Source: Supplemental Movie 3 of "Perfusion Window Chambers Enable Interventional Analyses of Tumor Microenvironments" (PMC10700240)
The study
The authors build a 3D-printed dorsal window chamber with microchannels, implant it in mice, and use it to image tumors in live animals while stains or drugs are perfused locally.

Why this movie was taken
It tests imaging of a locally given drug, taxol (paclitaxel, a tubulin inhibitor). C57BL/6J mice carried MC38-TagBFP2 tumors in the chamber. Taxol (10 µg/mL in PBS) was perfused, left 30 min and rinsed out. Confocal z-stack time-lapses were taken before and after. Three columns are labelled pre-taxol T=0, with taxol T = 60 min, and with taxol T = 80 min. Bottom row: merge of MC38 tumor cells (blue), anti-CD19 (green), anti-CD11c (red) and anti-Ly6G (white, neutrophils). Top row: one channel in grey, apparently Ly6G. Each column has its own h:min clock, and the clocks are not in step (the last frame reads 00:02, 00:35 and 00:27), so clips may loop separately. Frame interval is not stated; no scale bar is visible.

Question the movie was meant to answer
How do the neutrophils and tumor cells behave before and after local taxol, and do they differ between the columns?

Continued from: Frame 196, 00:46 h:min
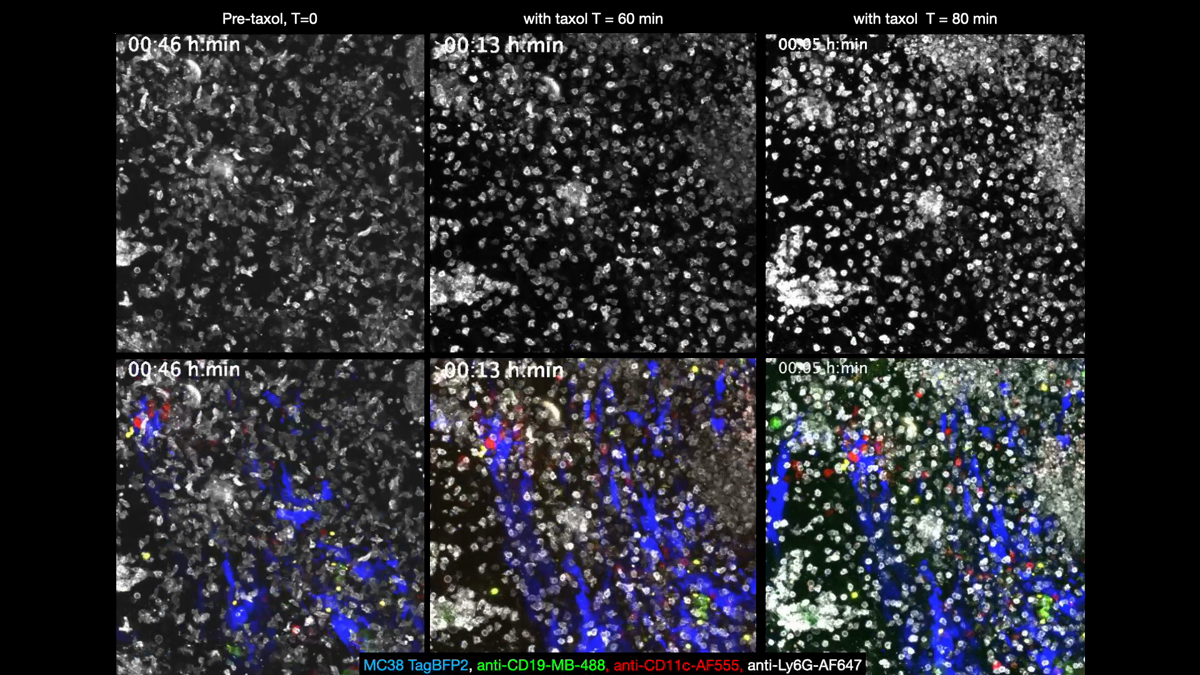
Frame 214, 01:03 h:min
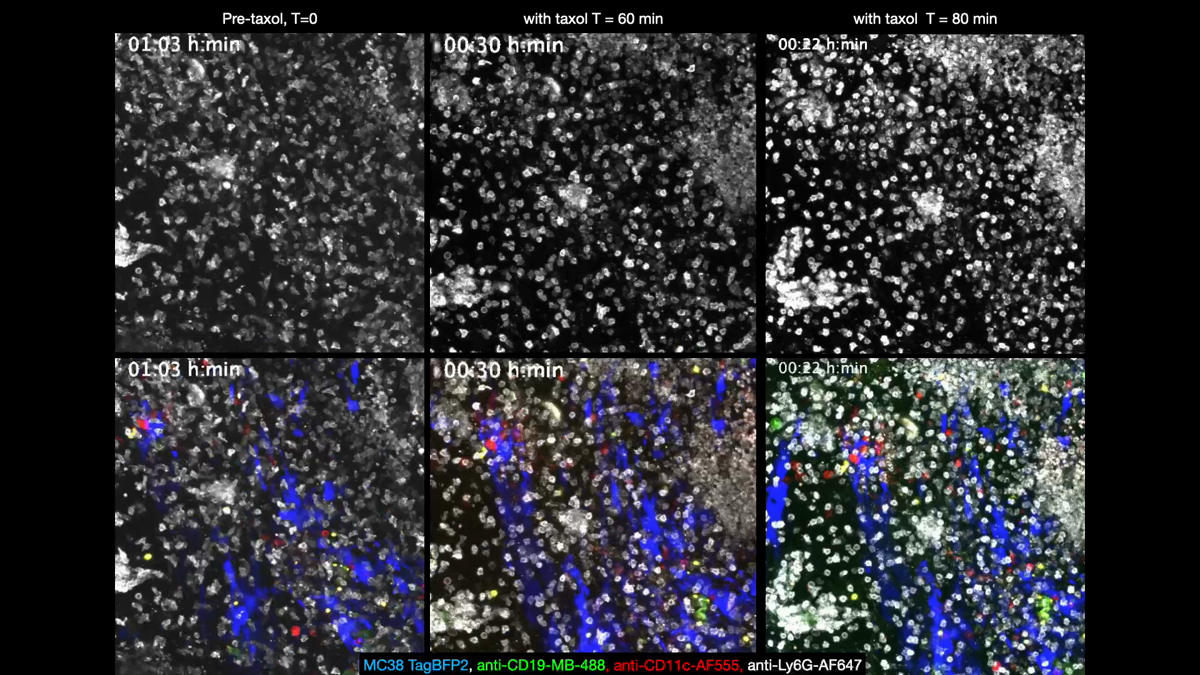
The neutrophils become modestly more compact before any taxol but do not stop. Between 00:52 and 00:55 their bent, stretched Ly6G outlines become on average shorter, though elongated cells remain, and all still change shape and place every 2 to 3 minutes. In the last two steps slightly more of them hold position, 16 to 18% against about 10% before, so they may be slowing a little. At 01:00 the MC38 strands above the central patch reappear, and by 01:03 the right-hand group of small Ly6G+ cells is emerging. Both landmarks recur after taxol, so this section may lie near the post-taxol depth. Even so, its neutrophils are irregular and shifting, not smooth, nearly fixed rings. Depth alone therefore explains the rounding poorly, although perfusion or elapsed time still could.

At 60 min, the left cluster's sideways arm breaks up again by 00:22 and isolated neutrophils also move, while MC38 strands hold. At 80 min, over nine in ten round neutrophils hold their place in each step over 17 minutes, and the tumor strands show no response. As replays, these stretches add no independent evidence.

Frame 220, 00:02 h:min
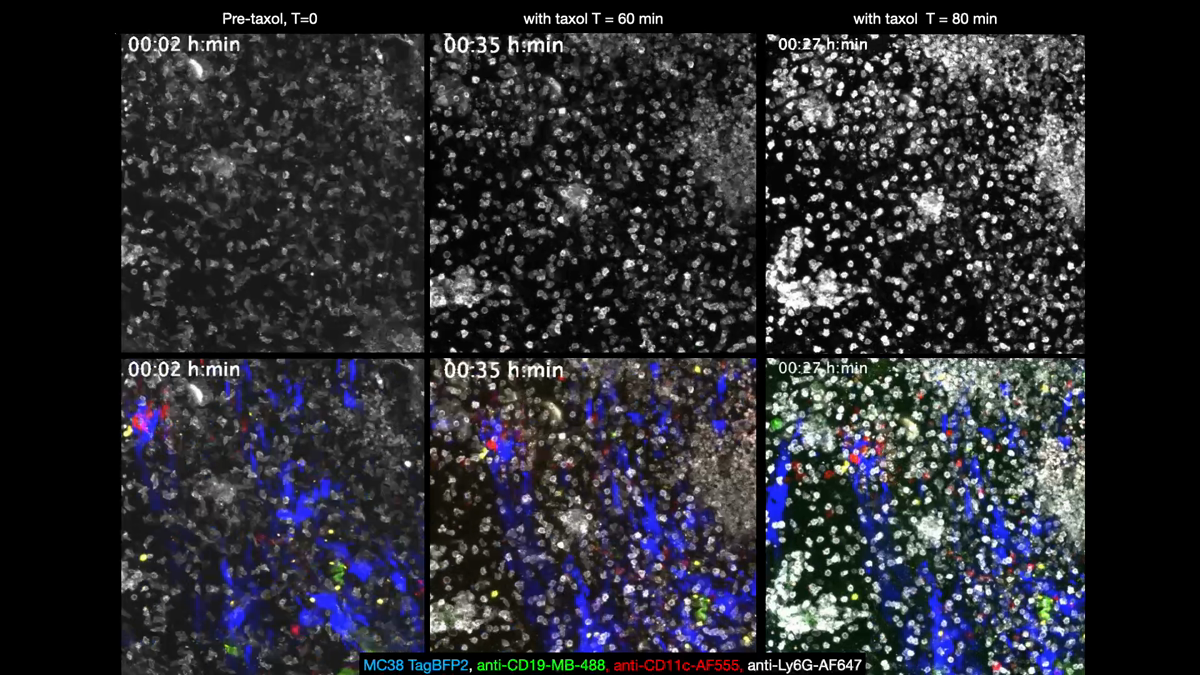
The neutrophils before taxol are back at their replayed start, so their thinner, bent Ly6G outlines are not a recovery of elongation. Within 2 minutes many of these outlines change shape or place, while the CD19+ structure and forked MC38 patch persist, again fitting rapid crawling.

The CD19+ structure is distinct here and after taxol but faint at 01:03. Its smooth decline through the pre-taxol clip fits bleaching, and fresh antibody or different display settings could explain its return, so it says little about depth. The pre-taxol sections share landmarks with the post-taxol tissue, and none contains mostly smooth, nearly fixed rings.

Over 5 minutes, neutrophils at 60 min stay compact and about six in ten hold their place in each step, while at 80 min nearly all do. Neutrophils are thus fast before taxol, slowed at 60 min and almost arrested at 80 min. Stabilized microtubules could disturb polarity, but in other work taxol did not slow neutrophils or T cells (PMC7900162), so the arrest may need a further cause, and without a vehicle control none can be assigned. The MC38 strands show no response.

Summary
In this living MC38 tumor, a dense neutrophil infiltrate surrounds elongated strands of cancer cells. Neutrophils crawl by pushing out an actin-rich front and contracting the rear, while microtubules mainly help steer them.

Before taxol (00:00 to 01:03), bent and stretched Ly6G outlines changed shape and place so fast that only about one neutrophil in ten was found within a quarter of a cell diameter 2.7 minutes later. They became modestly more compact from 00:55 but kept moving.

In the 60-min clip (00:00 to 00:38), neutrophils were mostly round, and about half to six in ten held their place per step. The others shifted, and the left cluster's arm packed together by 00:16 and broke up by 00:22. In the 80-min clip, round neutrophils were stiller again, with 85% holding place per step at the start and about 99% from 00:30 to 00:55. A few cells still crept to the end, so the stillness is real.

MC38 strands stayed intact throughout. The clips looped, so repeats are not independent evidence, and depth shifts altered the pre-taxol section.

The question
The movie answers this partly. Neutrophils differ clearly among all three columns: elongated and crawling before taxol (length-to-width ratio about 1.8), rounded (about 1.5) and slowed at 60 min, rounded and almost arrested at 80 min (from 00:30). The 80-min field resembles the end of the 60-min clip most, so this is a progressive loss of movement, with no recovery after the rinse. The movie cannot assign this to taxol, because it has no vehicle column. Stabilized microtubules plausibly disturb polarity, but in other work taxol spoiled the polarity and steering of neutrophils and T cells without slowing them (PMC7900162), so perfusion, anaesthesia, light or antibody may contribute. Ly6G brightness and depth also differ. Tumor cells show no collapse or evident response, but a related taxane needed 20 to 48 hours to kill colorectal tumor cells in mice (PMC3654962), so these short clips would miss death.

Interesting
First, the neutrophils kept slowing within the 80-min clip, long after they had become round (60 min, 00:00). Rounding and arrest may therefore be separate steps, perhaps loss of polarity followed by failing actomyosin, energy or viability. I am confident of the slowing, unsure of the cause. Vehicle perfusion, a longer washout and a death dye would separate drug, chamber and injury effects.

Second, neutrophils became slightly more compact at about 00:52 to 00:55, before any drug, by about a third of the later change. Light exposure, anaesthesia or anti-Ly6G might weaken polarity, but depth also shifted. My confidence is moderate for the change and low for its cause. Reduced laser exposure and genetically labelled neutrophils would test it.

Third, the right-hand Ly6G+ sheet brightened (60 min, 00:00 to 00:38; 80 min, 00:00 to 00:55), even when neighbouring neutrophils hardly moved, so continued labelling is likelier than recruitment. It contains bodies smaller than nearby neutrophils, which could be shrunken cells, fragments or out-of-focus neutrophils. My confidence is low on their identity. Annexin V, a DNA dye and citrullinated histone staining would distinguish apoptosis, extracellular traps and intact cells.

